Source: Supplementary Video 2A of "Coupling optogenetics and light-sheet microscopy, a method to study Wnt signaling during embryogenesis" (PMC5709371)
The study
The authors fuse Drosophila β-catenin (Armadillo, Arm) to the plant photoreceptor domain CRY2, which can oligomerize in blue light, and to the red fluorescent protein mCherry. They use this fusion, Arm-CRY2-mCh, to ask when and where Wnt signaling is needed in the living embryo.

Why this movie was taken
It is the no-blue-light condition, to be compared with embryos exposed to 488 nm light. One armXM19 mutant embryo (its own Arm lacks the C terminus needed for transcriptional activation) expresses Arm-CRY2-mCh and is illuminated only with the 561 nm laser. Red is mCherry, so it reports the fusion protein. Single panel, light-sheet microscope, 20x objective; frames are maximum intensity projections of z-stacks with 1 µm steps, with deep out-of-focus planes removed. The printed clock runs from 00:00 to 19:00 hr, about 10 min per movie frame (estimated from the frame count). No scale bar is visible in the frames shown, and the embryo's orientation is not labelled.

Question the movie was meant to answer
Without blue light, how is the fusion protein distributed over time, and how does the embryo develop?

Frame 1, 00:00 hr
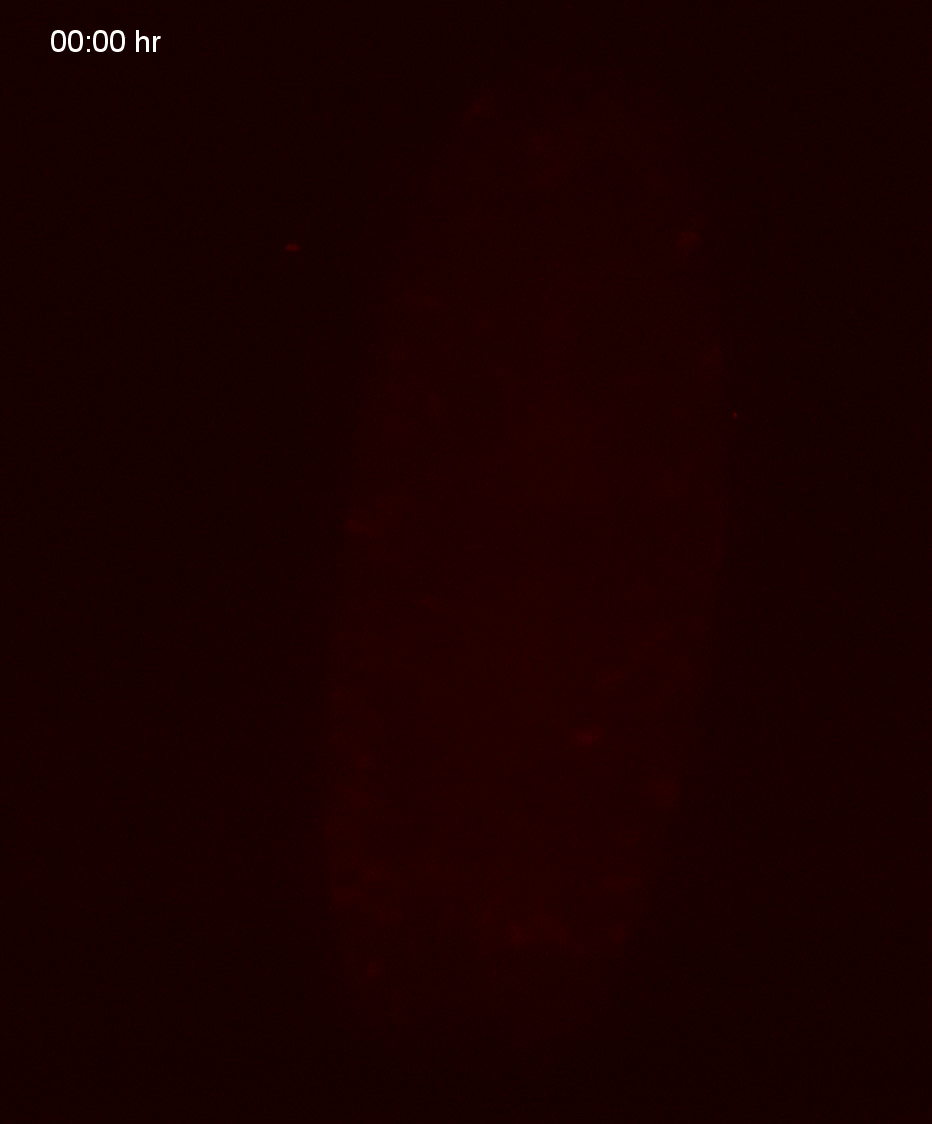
This is a fly embryo whose cells rely on one protein, Armadillo, for two jobs. At adherens junctions Arm links E-cadherin to α-catenin and so to actin, holding the epithelium together. In the cytoplasm, free Arm is normally captured by the Axin/APC/GSK3 destruction complex and degraded. Where cells receive the Wnt ligand Wingless, that degradation is blocked, and Arm accumulates, enters nuclei and activates targets with TCF, which pattern each segment.

The embryo's own Arm, armXM19, lacks the whole C terminus; embryos with no other source of Arm look like wingless mutants rather than falling apart as adhesion-defective arm alleles do [PMC338072]. The Arm-CRY2-mCh fusion therefore has to supply the signaling. CRY2 absorbs blue light and barely responds to 561 nm, so the fusion should stay unclustered here. The experiment asks whether it then behaves like normal Arm and supports development.

At the start the embryo holds very little detectable fusion protein: mCherry barely exceeds background and is mostly diffuse, with part of the central haze possibly yolk autofluorescence. Scattered brighter patches lie mainly in the peripheral layer, where the cells surround the yolk, but neither junctional outlines nor segmental stripes are visible. A beaded row of patches crosses the embryo near one pole and an oblique row runs along one flank; both may be tissue folds. Low signal shows only that little fusion has accumulated, not that the embryo is young, so the stage is uncertain.

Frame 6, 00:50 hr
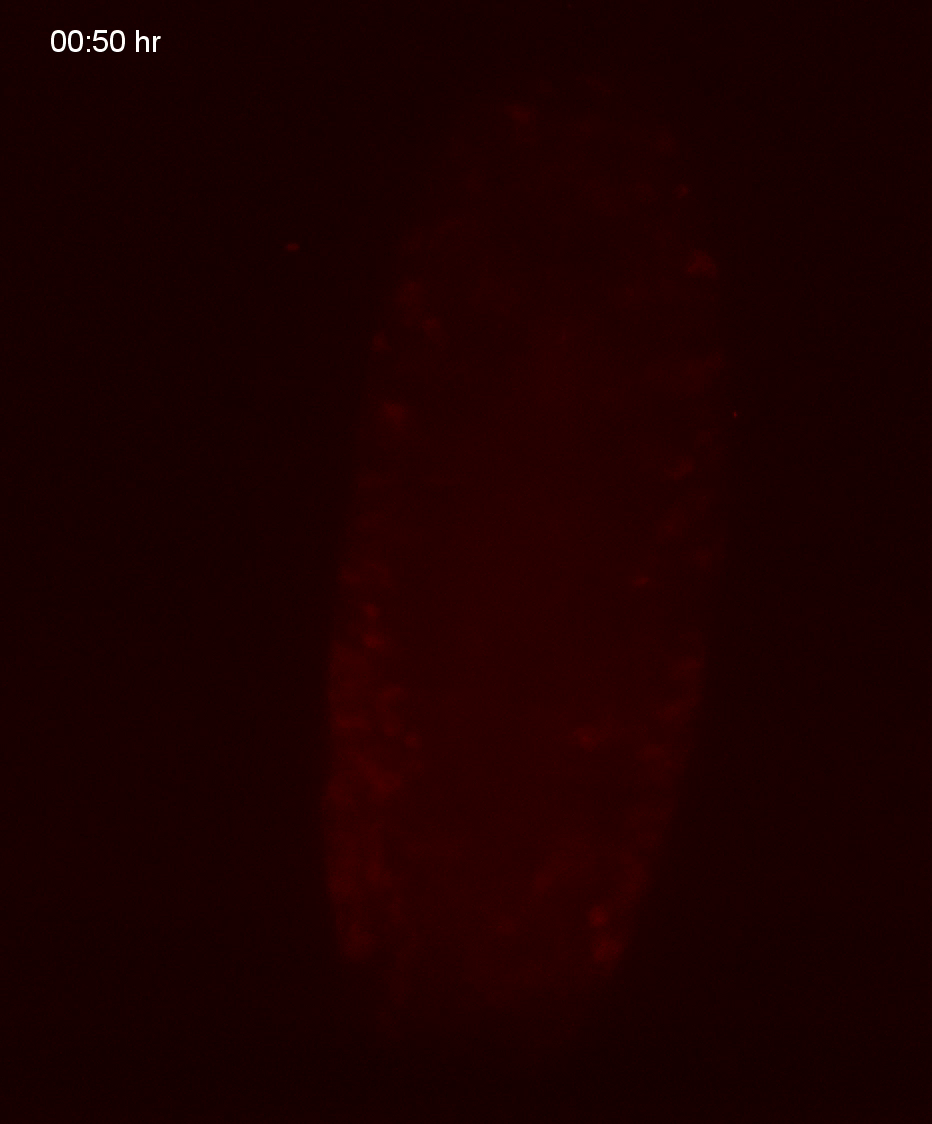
The embryo is now moving tissue on a large scale while its cells accumulate Arm-CRY2-mCh. Labelled cell patches along both flanks slide the same way, away from the end where a transverse edge was first seen. That edge and the oblique line ahead of it travel together, covering nearly a fifth of the embryo's length, slowly at first and then about four times faster. More labelled tissue follows from the pole while the embryo's outline stays put, so the cell layer is flowing inside a fixed shell. Tissue emerging around a pole fits either germband retraction seen from the belly, when abdominal segments swing back around the posterior pole and crowd headward on the ventral side, or germband extension seen from the back. Retraction is more likely: in wild type the fast phase of extension is over in about half an hour, whereas this flow is still speeding up after 50 minutes. The pole it comes from would be posterior in either case.

mCherry brightens in the peripheral cells, most along one flank, suggesting that synthesis outpaces degradation, although tissue entering the imaged planes may contribute. The patches remain irregular and broad; neither junctions nor Wnt stripes are resolved. Coherent flow fits an epithelium that is still adhesive.

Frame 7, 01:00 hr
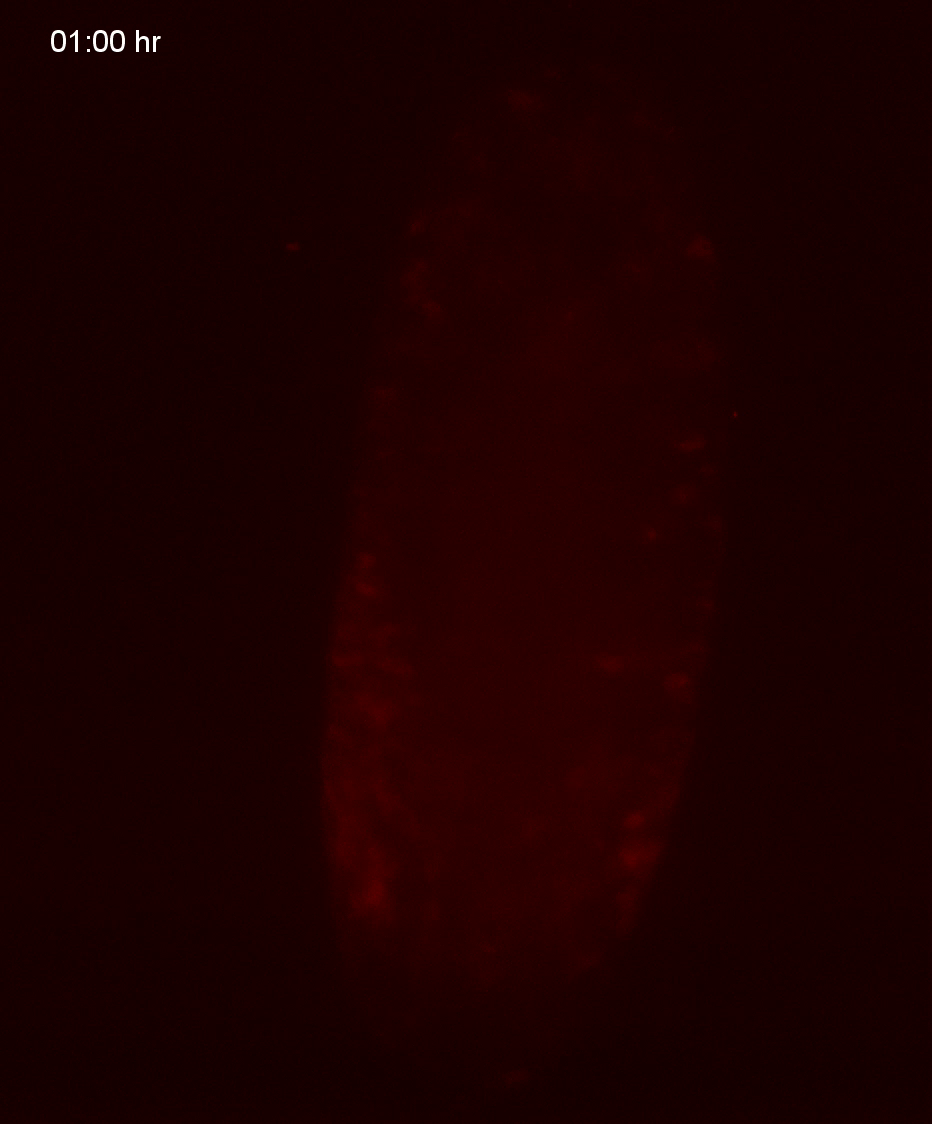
The tissue flow is still running, with cells near the pole it started from now moving fastest. On the flank with fainter label, patches near that pole advance about 7% of the embryo's length in 10 minutes, while those near the opposite pole shift only 1–2%, so the tissue between them is being compressed lengthwise. The brighter flank moves about half as far near that pole, perhaps because the embryo lies obliquely. The transverse edge of labelled tissue advances too.

If the embryo is about 0.5 mm long, as is typical, the fastest cells cover 3–4 µm/min. Lengthwise compression of tissue arriving from the posterior pole is what germband retraction should do to the ventral side, as the long germband shortens and its segments regain their final spacing. Extension seen from the back could also squeeze tissue ahead of it, but an hour of accelerating flow makes that less likely.

Arm-CRY2-mCh stays dim. One patch near the trailing end brightens slightly, perhaps because cells are crowding together rather than making more protein. Neighbouring patches keep their order as they move, consistent with intact adhesion.

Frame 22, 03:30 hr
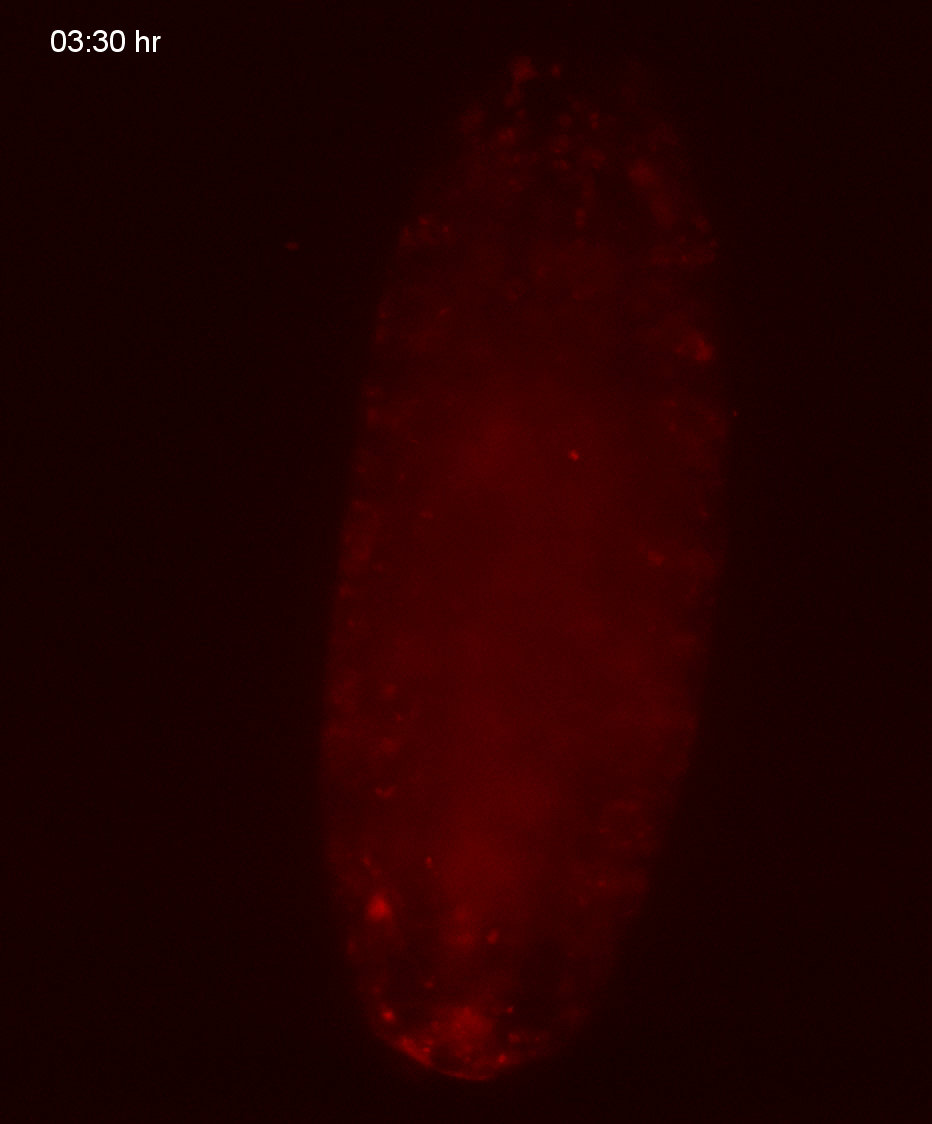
The germband has finished its fast flow, and the embryo turns to shaping its head while fusion protein accumulates. The flow peaks between 01:00 and 01:20, when tissue near the posterior pole covers up to about 8% of body length in 10 minutes, and has almost stopped by 01:40. The trunk then drifts 2–5% back toward the tail and settles by about 03:10. A flow of at least an hour and a half that ends in a settled trunk fits completed germband retraction.

At the opposite pole, tissue does not stop: flank patches keep converging on the tip, and at 01:50–02:10 a dark oval opening with a labelled rim lies there, probably the mouth. In wild type, the jaw-forming segments move toward the mouth at the start of head involution, so this pole is probably the head and the view is ventral.

The central mCherry haze rises about 2.5-fold above background between 01:00 and 03:30. Constant yolk autofluorescence could not do that, so Arm-CRY2-mCh is probably accumulating. The flank's broad patches fade into finer spots. Bright puncta gather at the posterior pole from about 01:40 and later at the head end. Without blue light, CRY2 clustering is an unlikely cause; dying cells or macrophages holding undegraded mCherry would fit, but cell identity is unresolved. No Wnt-like stripes are visible.

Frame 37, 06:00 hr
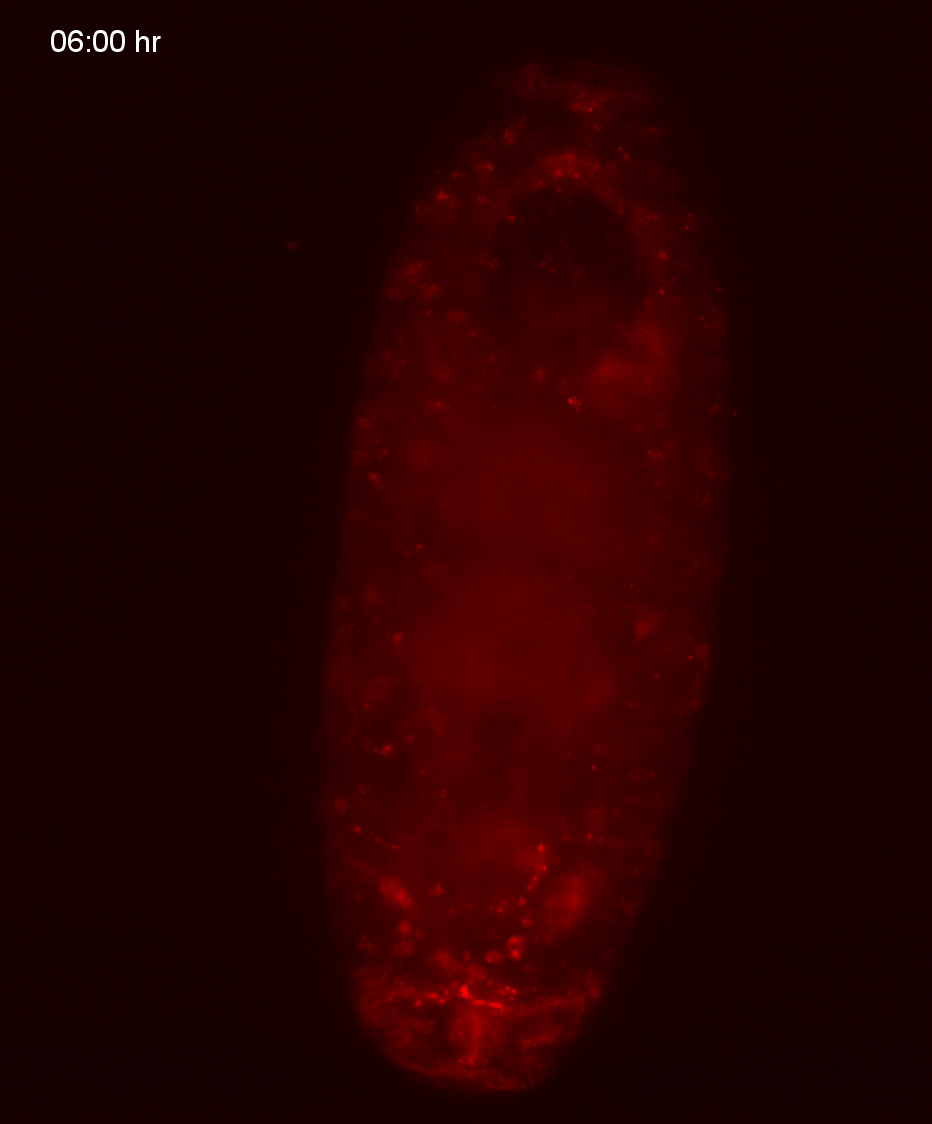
The embryo has moved from its quiet phase into building organs. At the posterior pole, paired lobes bulge out on either side of a midline cleft by 04:00, then by 05:10 become a broad cap behind a puncta-lined furrow, probably the last abdominal segments with the anus between them. A rounded tissue next to it elongates, bends and shifts off the midline, perhaps the hindgut. At the head, a labelled arch frames a widening dark dome, probably weakly labelled brain or a space left by head involution, while a rounded lobe moves back and to one side, perhaps the foregut or proventriculus.

From about 04:50, dim transverse gaps divide the central mCherry haze, as if the yolk-filled midgut were constricting. In wild type the first fold forms halfway along the midgut at stage 15, a few hours after retraction ends, so this timing supports retraction as the early flow. The middle constriction needs Wingless acting in the visceral muscle [PMC11977022], so the fusion may be signaling, though maternal product could contribute.

Puncta multiply, one beaded row running inward from the furrow. Macrophages or fusion retained in dying cells could explain them, and they show that a punctate pattern arises without blue light.

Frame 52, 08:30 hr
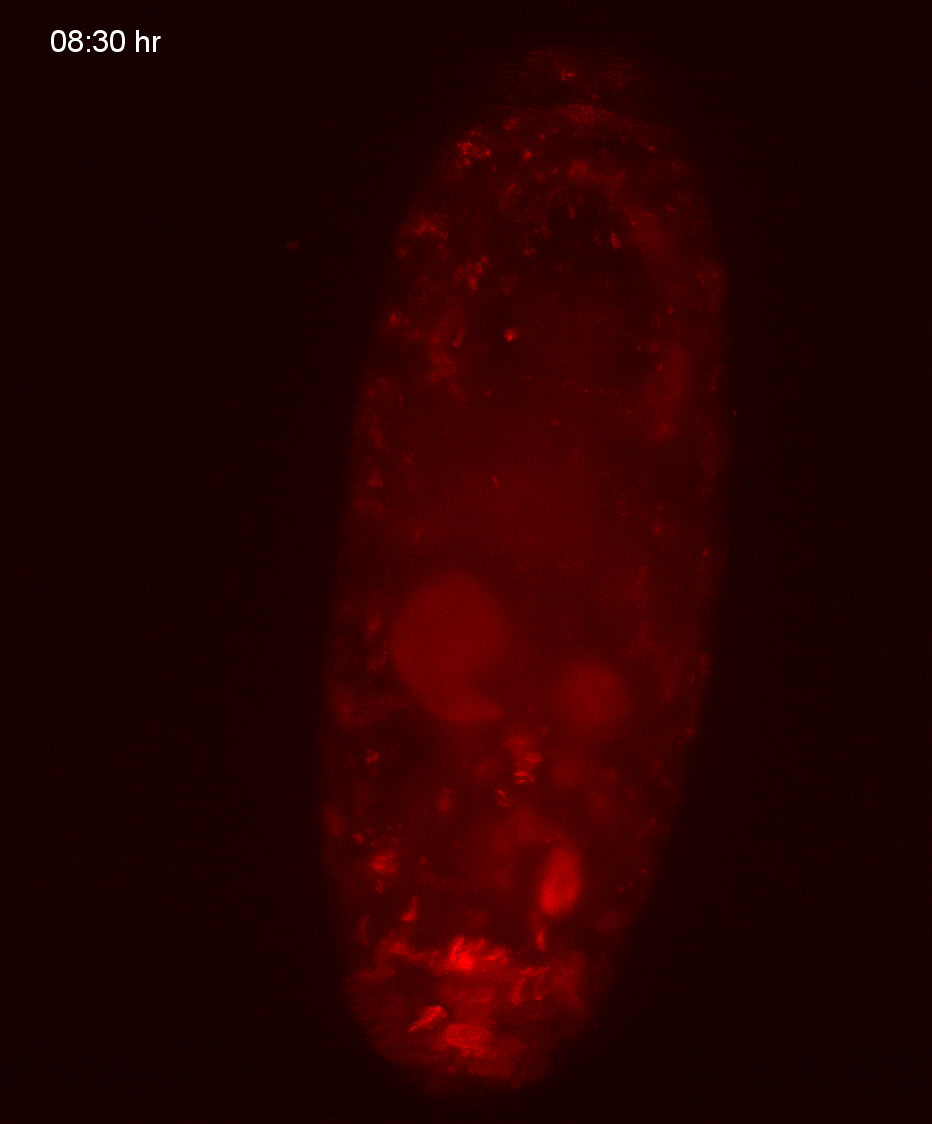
The embryo has partitioned its midgut and appears to have started moving. One broad block of central signal resolves by 06:50 into a large rounded sac and a smaller body beside it. The sac then sharpens and grows a tail that hooks toward the midline, as expected when visceral muscle folds the yolk-filled gut into chambers. In wild type the folds are complete 75–90 minutes after the first appears, and the organ then starts to coil [PMC9275821]; the somewhat slower pace here fits a cool stage. The oval organ nearer the posterior pole compacts and brightens; it is probably a gut segment, but its identity is uncertain.

At 08:30, puncta that were still compact at 08:20 become repeated streaks at both ends, probably because tissue shifted between z-slices. Somatic muscle twitching is the likely cause. In wild type the first brief twitches come about 15 hours after egg laying and arise in the muscle itself, with nerve-driven bouts following about two hours later [PMC3631234], so these need not mean that motor neurons are working. Twitching some seven hours after the early flow ended fits retraction, since wild type takes five to six hours at 25 °C. Reaching this stage fits a functional, unclustered fusion but does not prove normal Wnt patterning.

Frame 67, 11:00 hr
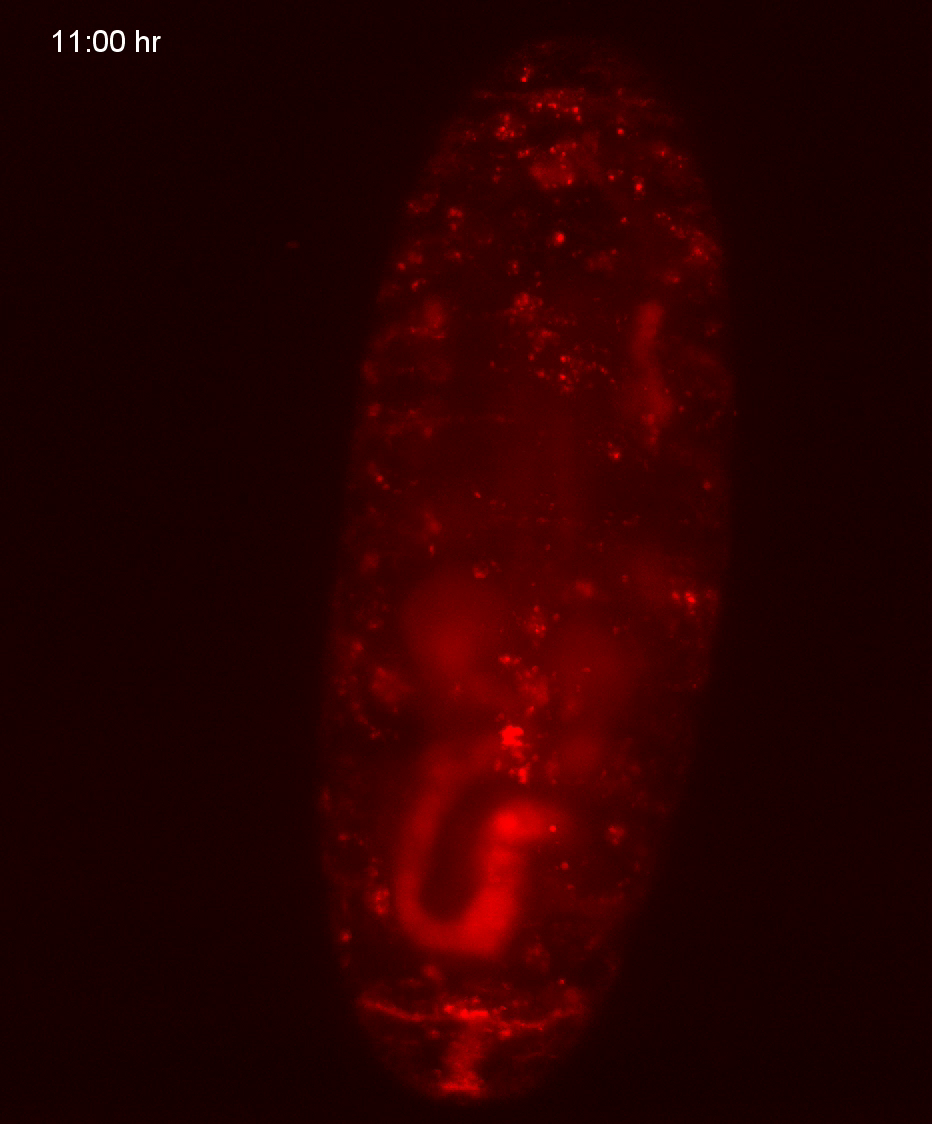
The embryo is turning its chambered midgut into a narrow, coiled tube, probably as visceral muscle squeezes yolky contents along it. At 09:40 the sac still ends in a short tail. By 10:10 a thin limb extends from it toward the posterior pole, and by 11:00 this is a bright, thick U ending in a hook. The sacs dim as the U brightens, which fits transfer of lumenal material, though looping into the imaged planes would look similar. The signal could be yolk autofluorescence rather than fusion.

Streaks appear at 08:30, 09:00 and 09:40 but not at 09:20 or from 10:10 to 11:00, supporting episodic muscle twitching.

A slender organ lies on each flank of the head half from 08:50 to 09:50, and one of them is a sharp, elongated rod by 10:50. Their pairing and place behind the head fit salivary glands, which extend back from the mouth region. The gut loop and its arch crowd the other end, as posterior midgut and hindgut would, so both ends now agree with the mouth-like opening seen early: the puncta-lined furrow marks the posterior.

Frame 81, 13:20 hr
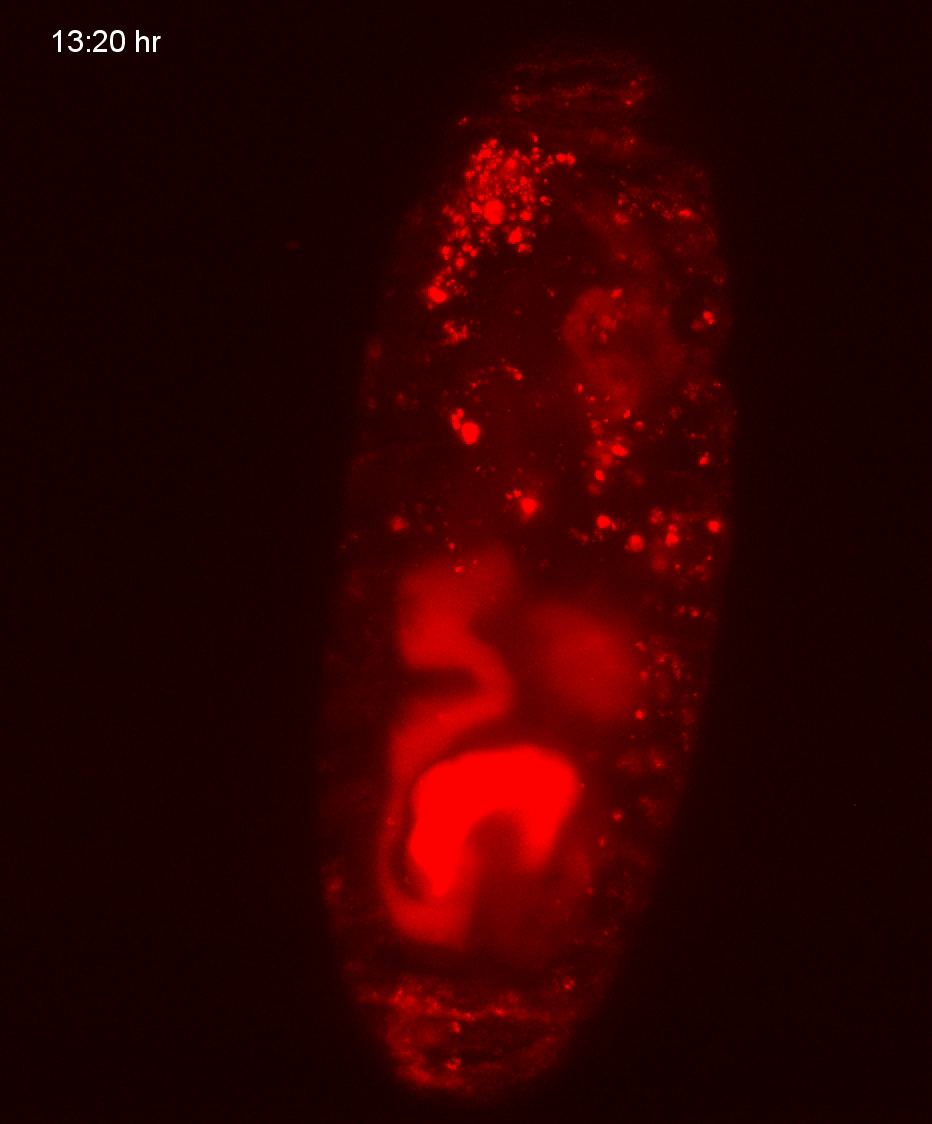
The embryo keeps remodelling its gut while muscle activity flares and then subsides. Puncta streak at 11:50 and 12:10, and the gut loop dims and distorts, as expected when twitching shifts tissue between z-slices. From 12:30 no streaks appear, and the coils hold nearly the same shape from 13:00 to 13:20, suggesting a quiet bout or failing movement.

The sac now joins the thin limb through an S-bend, supporting one continuous tube. The thick arch brightens sharply between 12:30 and 13:00, reaching the top of the display range, but sac and limb brighten too, so my earlier idea of simple transfer from the sacs is insufficient. Yolk should be shrinking by now, so yolk autofluorescence alone explains this poorly; fusion shed into the gut, or another lumenal fluorophore, could contribute.

Large round globules travel together along the midline: they lie near the head at 11:20–11:30, gather over the gut about a fifth of body length farther back from 11:40 to 12:10, and are back at the head by 12:40, where they stay crowded. Such quick, joint shifts fit loose bodies carried in the body fluid by contractions, such as circulating cells or debris, better than migrating cells. Their lysosomes could retain degradation-resistant mCherry; without blue light they are weak evidence for CRY2 clustering. The putative salivary gland curls into a rounded form, through remodelling, rotation or early deterioration.

